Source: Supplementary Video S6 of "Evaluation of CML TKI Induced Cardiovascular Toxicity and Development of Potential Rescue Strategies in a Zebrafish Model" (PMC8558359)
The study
The authors put dechorionated zebrafish embryos in medium containing one of several kinase inhibitors from 2 to 4 days post fertilization, then examine body shape, blood vessels and circulation at 4 days. DMSO is the negative control. At 2 days the major trunk vessels and active circulation are already established.

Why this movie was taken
It belongs to a set of live videos, one per condition, used to look at blood circulation. This embryo was treated with 3 µM ponatinib, as printed at top left. It is a single-panel transmitted-light view of a live embryo; no fluorescence is shown, so dark and coloured areas are natural contrast and pigment. The study's main line is Tg(kdrl:EGFP), with GFP in endothelial cells; the genotype of this embryo is not stated separately. Live videos were taken on a stereo zoom microscope. No clock or scale bar is visible, and frame interval and playback speed are not stated.

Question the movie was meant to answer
What is the state of blood circulation in the embryo after this treatment?

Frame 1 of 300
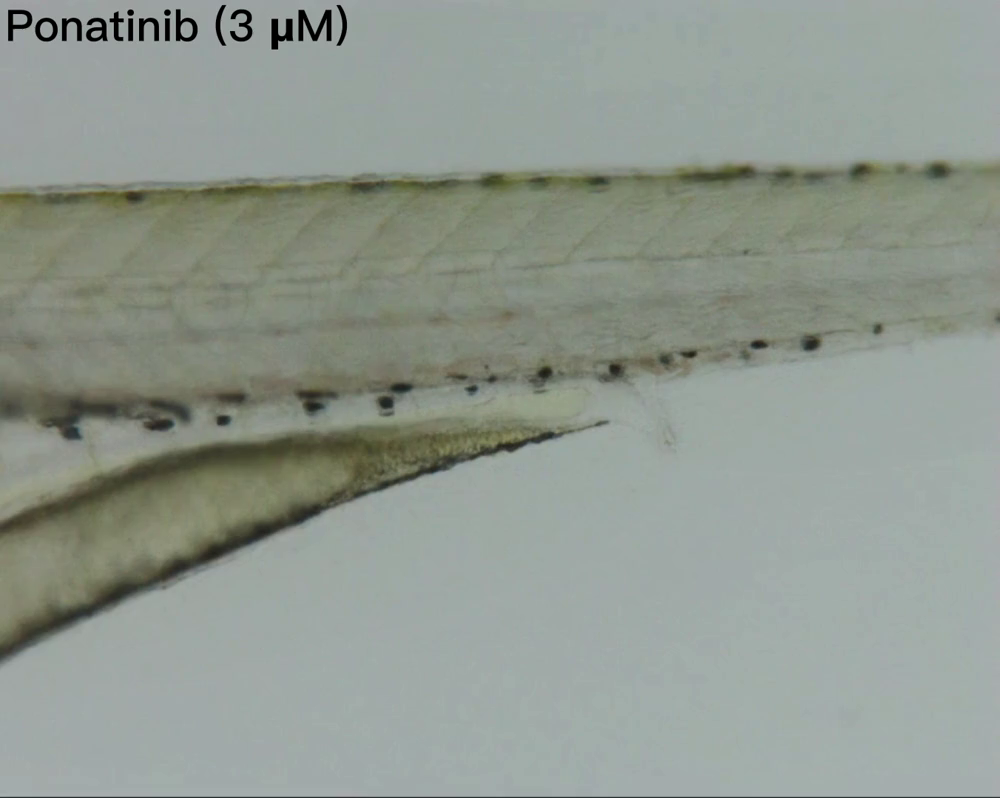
The trunk and anterior tail of a live zebrafish larva lie side-on here, head end toward the yolk. Segmented muscle blocks flank the notochord; beneath it the dorsal aorta normally carries blood tailward in heartbeat-driven pulses, and the cardinal vein returns it more steadily below. Intersegmental vessels connect to these trunks along the somite boundaries. Nucleated erythrocytes full of haemoglobin serve as natural flow tracers, so no label is needed. Ponatinib was designed against BCR-ABL but is known to inhibit VEGF, FGF, PDGF and Src-family kinases too. Because the main vessels already carried blood when treatment began, the test is whether the drug disrupts a working circulation.

The body axis is straight and the somite boundaries are intact, so gross trunk patterning survived. Faint reddish streaks run along the axial vessel region, with small patches near the ventral melanophores, probably erythrocytes that are sparse or pooled rather than filling the vessels. The pale band between trunk and yolk is mostly gut: its lumen is distended and ends bluntly just short of the vent. The yolk behind it is bulky compared with the slender extension of the DMSO embryo filmed in the same set, which suggests slow yolk use or delay. One frame cannot show flow; whether those red cells move in the coming frames will decide it.

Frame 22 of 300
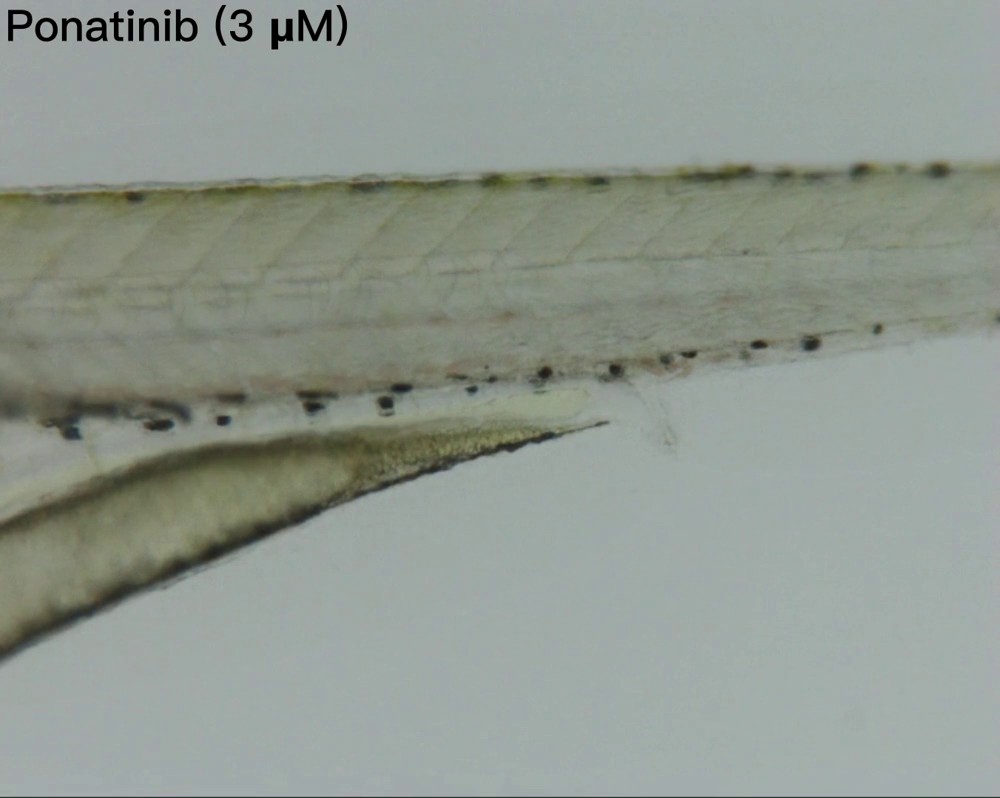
The circulation in this stretch of trunk and tail appears to be at a standstill. The reddish patches beside the ventral melanophores, including the curved one just behind the vent, keep their shape and position throughout, and the fainter streaks along the axial vessels neither advance nor pulse. In a flowing vessel, erythrocytes would reshuffle between frames and give these areas a shifting grain. The blood cells are therefore probably pooled and stationary in the ventral veins, with little sign of a red-cell column in the aorta. Very slow creep, or sparse cells too faint to see at this magnification, cannot be excluded over so short an interval.

Stasis does not say where the failure lies. A weak or stopped heart would remove the driving pressure, whereas collapsed or blocked vessels would stop flow despite a beating heart. The heart is out of view, but the lack of even a back-and-forth rocking of the pooled cells suggests that little pulse pressure reaches them.

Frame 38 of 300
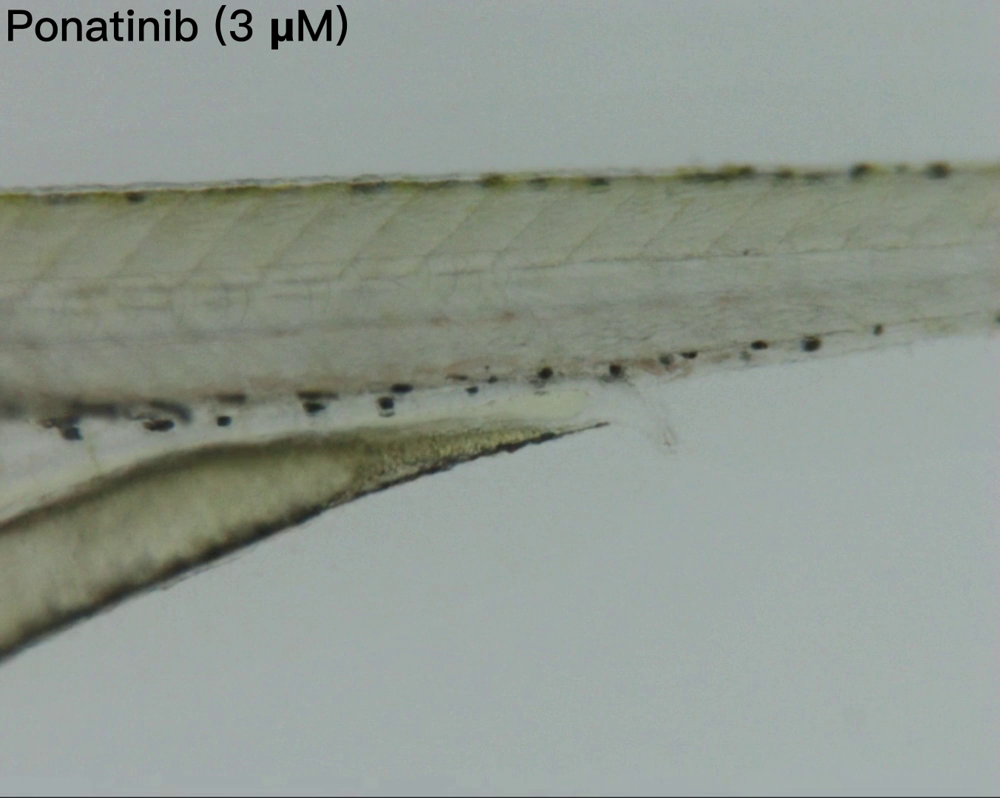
Circulation remains apparently arrested. The pooled erythrocytes beneath the trunk and just behind the vent hold their outlines and positions, with no progressive flow or repeated to-and-fro movement, and no cells can be seen passing through the axial or intersegmental vessels. The longer observation strengthens the case for stasis over a brief pause between heartbeats, although the unknown frame interval means very slow or infrequent flow could still be missed.

The muscle blocks stay translucent with sharp boundaries, so the trunk shows no obvious widespread tissue breakdown despite the lost flow. That is plausible at this age: zebrafish embryos can survive several days without circulation (PMC7554775), because they are small enough for oxygen to reach the tissues by diffusion through the skin. Preserved muscle therefore does not argue against severe circulatory failure. It also cannot tell us whether ponatinib acted mainly on the heart, the endothelium or both.

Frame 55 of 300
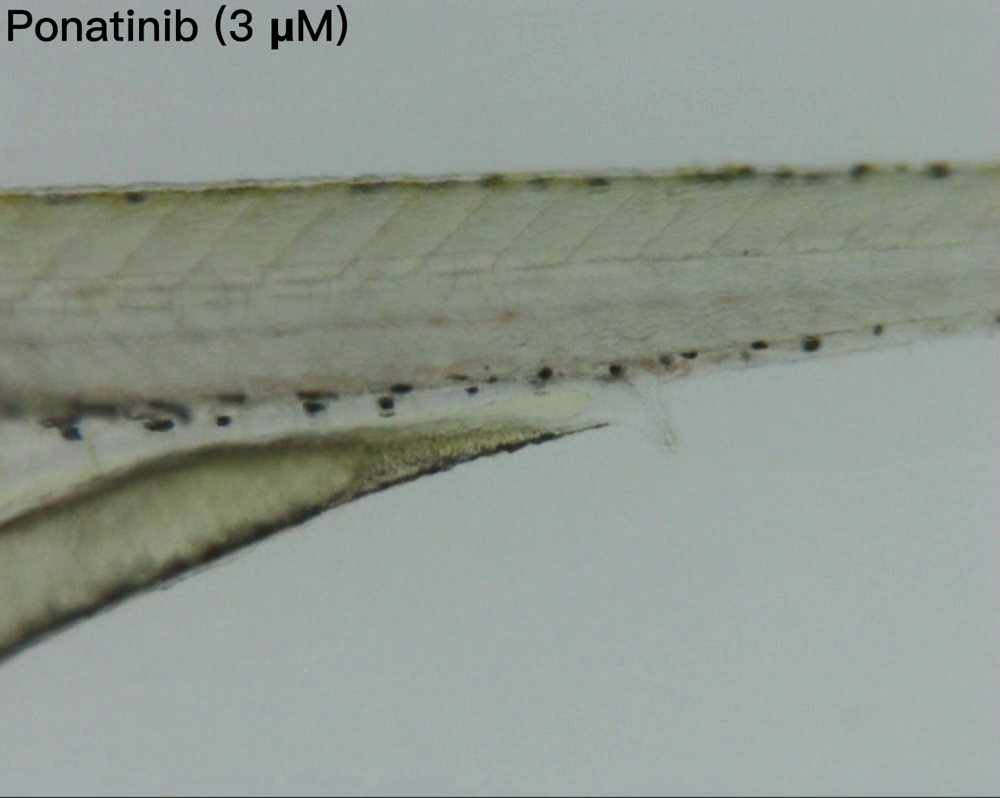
The trunk circulation shows no sign of restarting. Erythrocytes in the reddish streak above the ventral melanophores, in the faint axial line and in the curved patch just behind the vent keep the same arrangement throughout, with no cells advancing or rocking back and forth. A heart delivering effective beats, even weak or irregular ones, would be expected to nudge loosely held cells at some point, so continued stillness makes it more likely that pulse pressure is not reaching these vessels. Cells trapped in narrowed or clotted segments could look equally still, and the movie cannot separate these causes.

The blunt end of the gut lumen begins to soften toward the vent, a slight change that lies outside the vessels and says nothing about flow. The trunk muscle does not twitch, but embryos are often anaesthetised for such filming, so that is not evidence of drug toxicity.

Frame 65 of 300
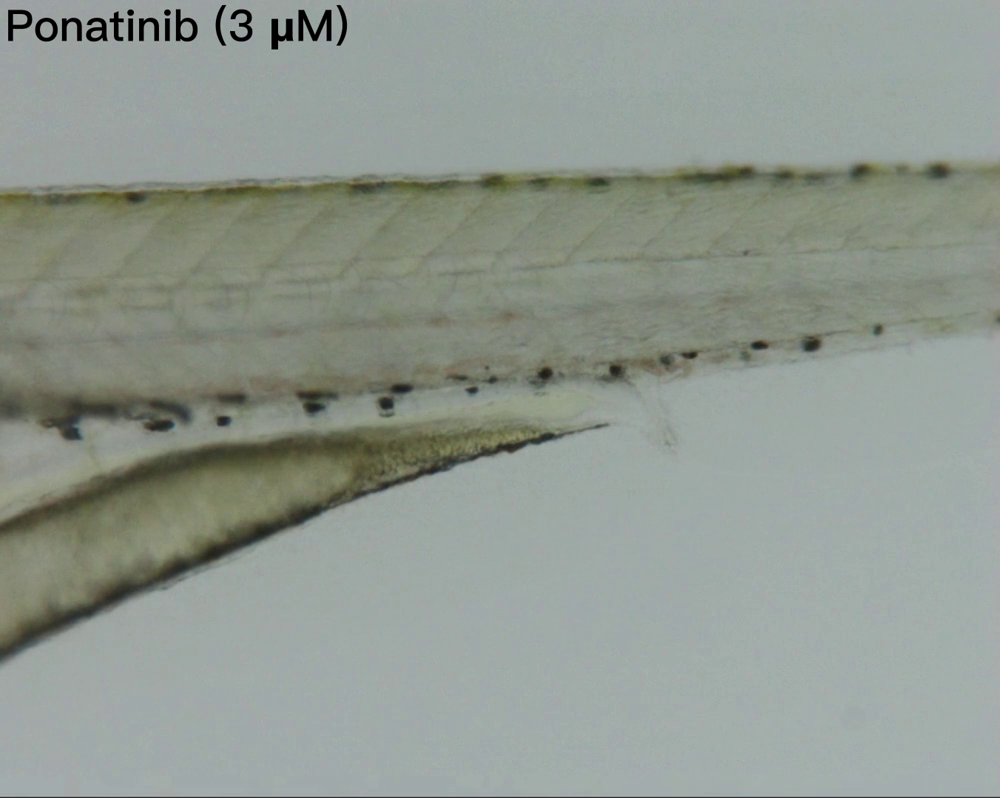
The trunk circulation remains arrested. The erythrocytes in the curved patch just behind the vent keep the same outline, and those in the ventral streak and the faint axial line neither advance nor rock. Ahead of the vent, the gut lumen changes slightly: its blunt end draws out into a taper toward the vent, perhaps the start of a gut contraction.

Where the red cells remain offers a weak clue. Most of the visible blood colour lies ventrally, where the cardinal vein and the start of the caudal venous plexus run, while the aortic region shows only faint traces. When arterial pressure falls, blood tends to collect in the wide, compliant veins, so this pattern fits loss of effective pumping. Local blockage or regressing vessels could also strand cells there. Intersegmental vessels carry no visible red cells, but without an endothelial signal, empty vessels cannot be told from missing ones.

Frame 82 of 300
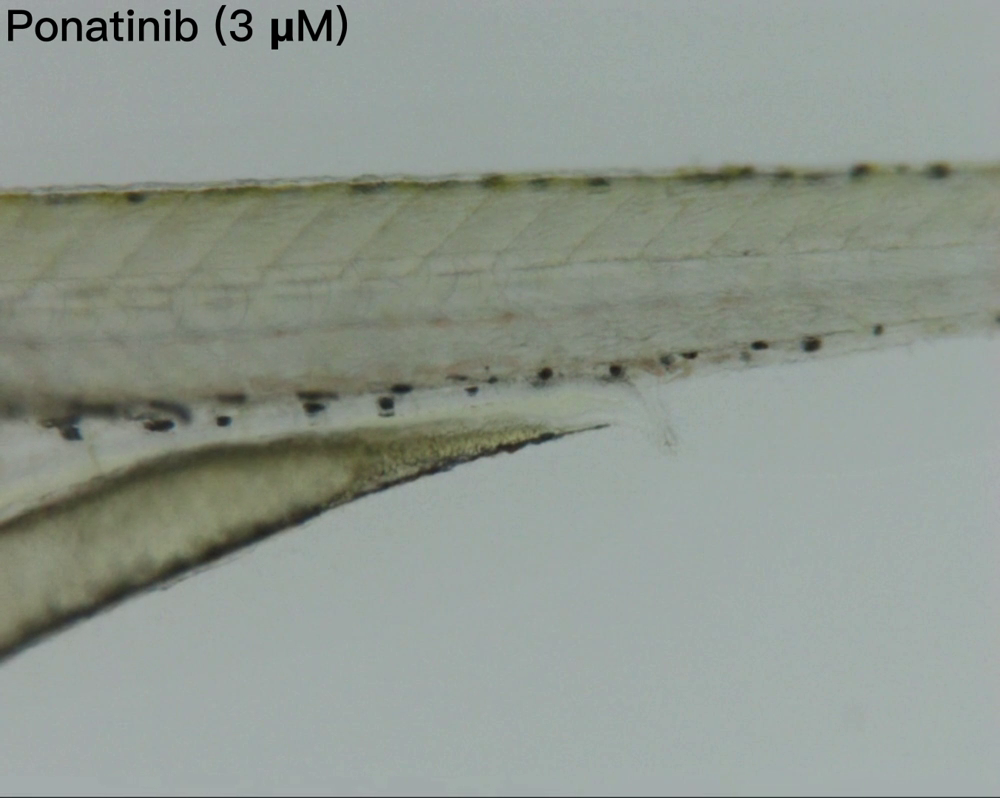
The hindgut is now moving while the trunk circulation stays arrested. Its lumen narrows ahead of the vent and its tapered tip extends to the vent, while the melanophores and muscle beside it keep their places, so this is a real shape change and probably a slow contraction pushing contents tailward.

The blood does not share this movement. The ventral erythrocyte streak holds its place beside the melanophores, which are fixed in the tissue and so serve as landmarks, and the two small reddish spots in the axial streak keep their spacing. Even a slow, uniform creep of blood would have to shift red cells past these landmarks, so any remaining flow must be extremely slow or carry too few cells to see.

The axial spots lie beneath the notochord, at the level where the DMSO embryo of the same set carries moving blood in its aorta. They are therefore probably stranded erythrocytes, although pigment or tissue near the notochord would be equally still.

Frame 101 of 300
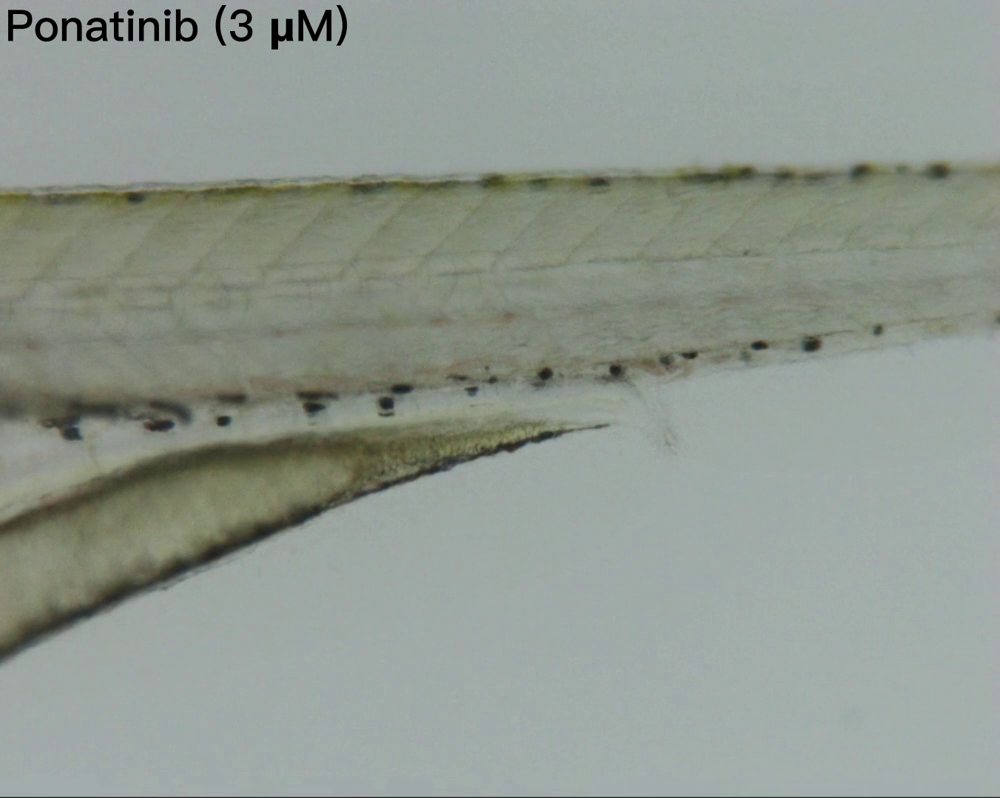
The hindgut empties in front of the vent: the pale lumen that was open at the start of this interval closes along its last stretch, leaving only a small pouch beside the vent. The tip of the yolk extension below shifts toward the closing gut, while melanophores and muscle hold still. Circular smooth muscle has probably squeezed the contents tailward or partly out. In other work, regular gut contractions are visible in zebrafish by 4 days (PMC7859111), so this activity fits the embryo's age and shows that the tissue is alive.

The trunk circulation stays arrested meanwhile. Erythrocytes in the ventral streak hold their places between the melanophores, the curved patch behind the vent keeps its outline, and no new red cells enter from the head side or drain away. Even the gut's movement does not displace the pooled cells. A stable pool fits loss of pumping, but blood that has settled behind a complete blockage would look the same. Ponatinib is known from other work to harm both heart and endothelium, and nothing here favours one target over the other.

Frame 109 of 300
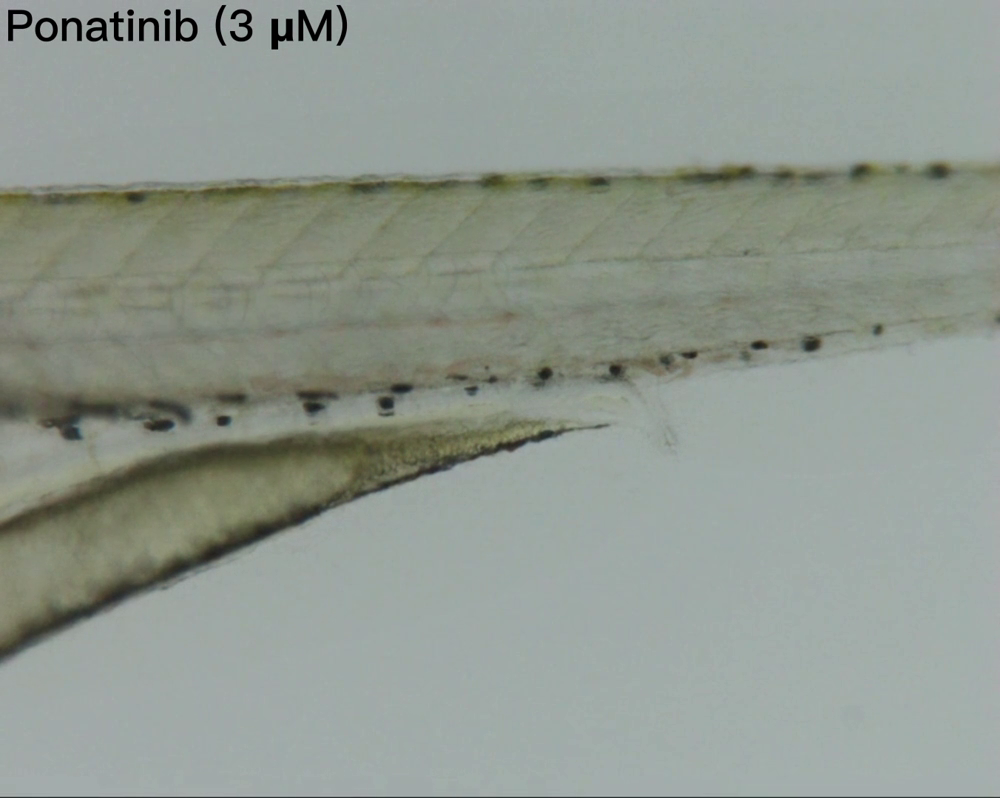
The hindgut stays closed ahead of the vent, and the small pouch beside the vent becomes clearer, as if contents have gathered there. A contraction that holds its segment shut would look like this, although the movie shows neither the muscle nor the contents directly.

The trunk circulation remains arrested: erythrocytes in the ventral streak and in the curved patch behind the vent keep their places beside the melanophores. The axial reddish streak becomes slightly fainter and then sharper, but nothing travels along it, and the neighbouring tissue softens with it, so this is image variation and not a passing pulse of red cells. Gut motility and blood flow are therefore separate here: enteric smooth muscle contracts by its own activity and, at least over this interval, does not need local circulation to do so.

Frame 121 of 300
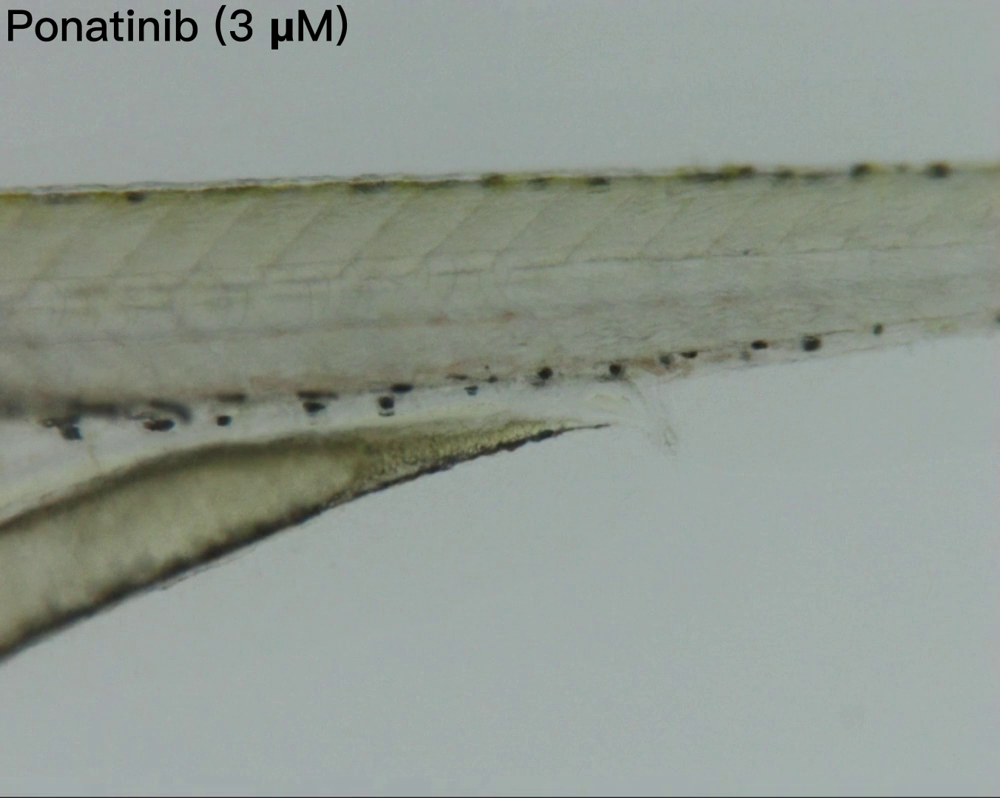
The trunk circulation remains arrested. Erythrocytes in the ventral streak and in the curved patch behind the vent stay in place beside the melanophores, and the faint axial streak shows no advancing cells or pulse. The slight variation in its contrast affects the surrounding tissue too, so it is not evidence of flow. The hindgut stays closed, with its small pouch still beside the vent.

Stable pooling supports stasis but does not separate pump failure from obstruction. Telling them apart would need a view of the heart, where vigorous beating without trunk flow would point toward obstruction or vessel collapse, and weak or absent beating toward loss of driving pressure.

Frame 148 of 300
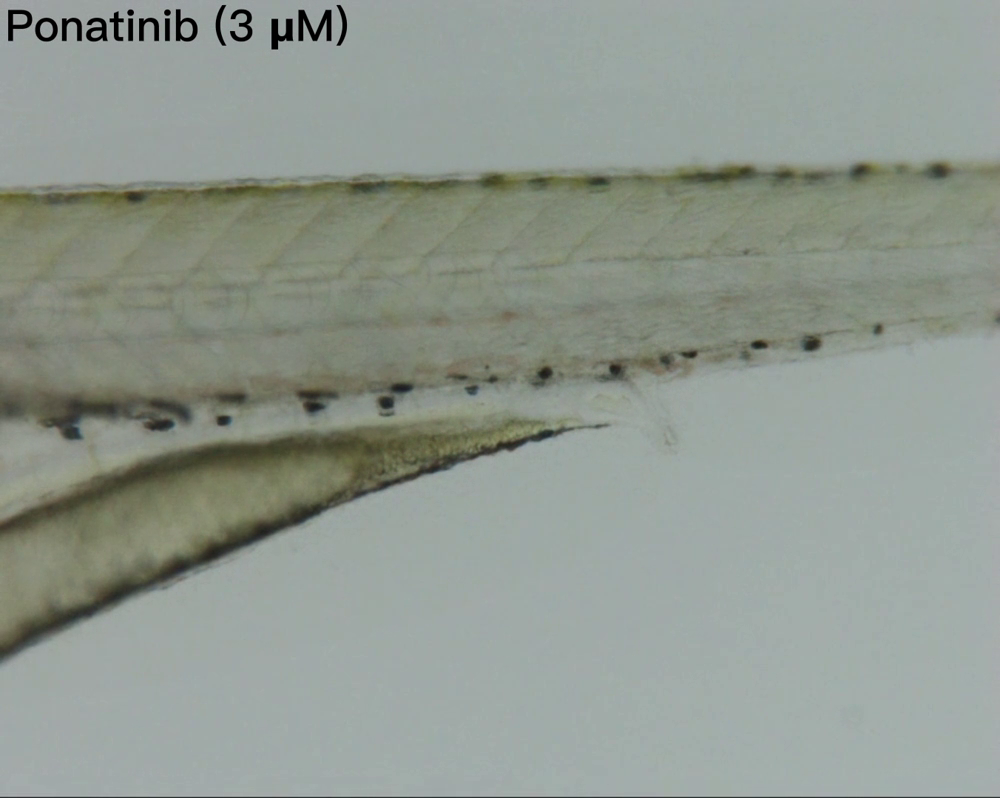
The trunk circulation remains arrested, with no visible change over this interval. Erythrocytes in the ventral streak and in the curved patch behind the vent hold their positions beside the melanophores. Slight softening along the axial streak also affects the neighbouring muscle, so it does not mark passing blood. The hindgut ahead of the vent also stays closed.

Prolonged stasis should limit nutrient delivery. From other work, the yolk syncytial layer packages yolk lipid into lipoproteins that the bloodstream carries to the tissues (PMC7444587). Without circulation, the trunk probably relies on its own reserves and on local diffusion. The bulky yolk ahead of the vent could partly reflect slowed export, but developmental delay or direct drug effects could also leave yolk unused, and its volume does not visibly change here. Its size therefore does not independently show circulatory failure.

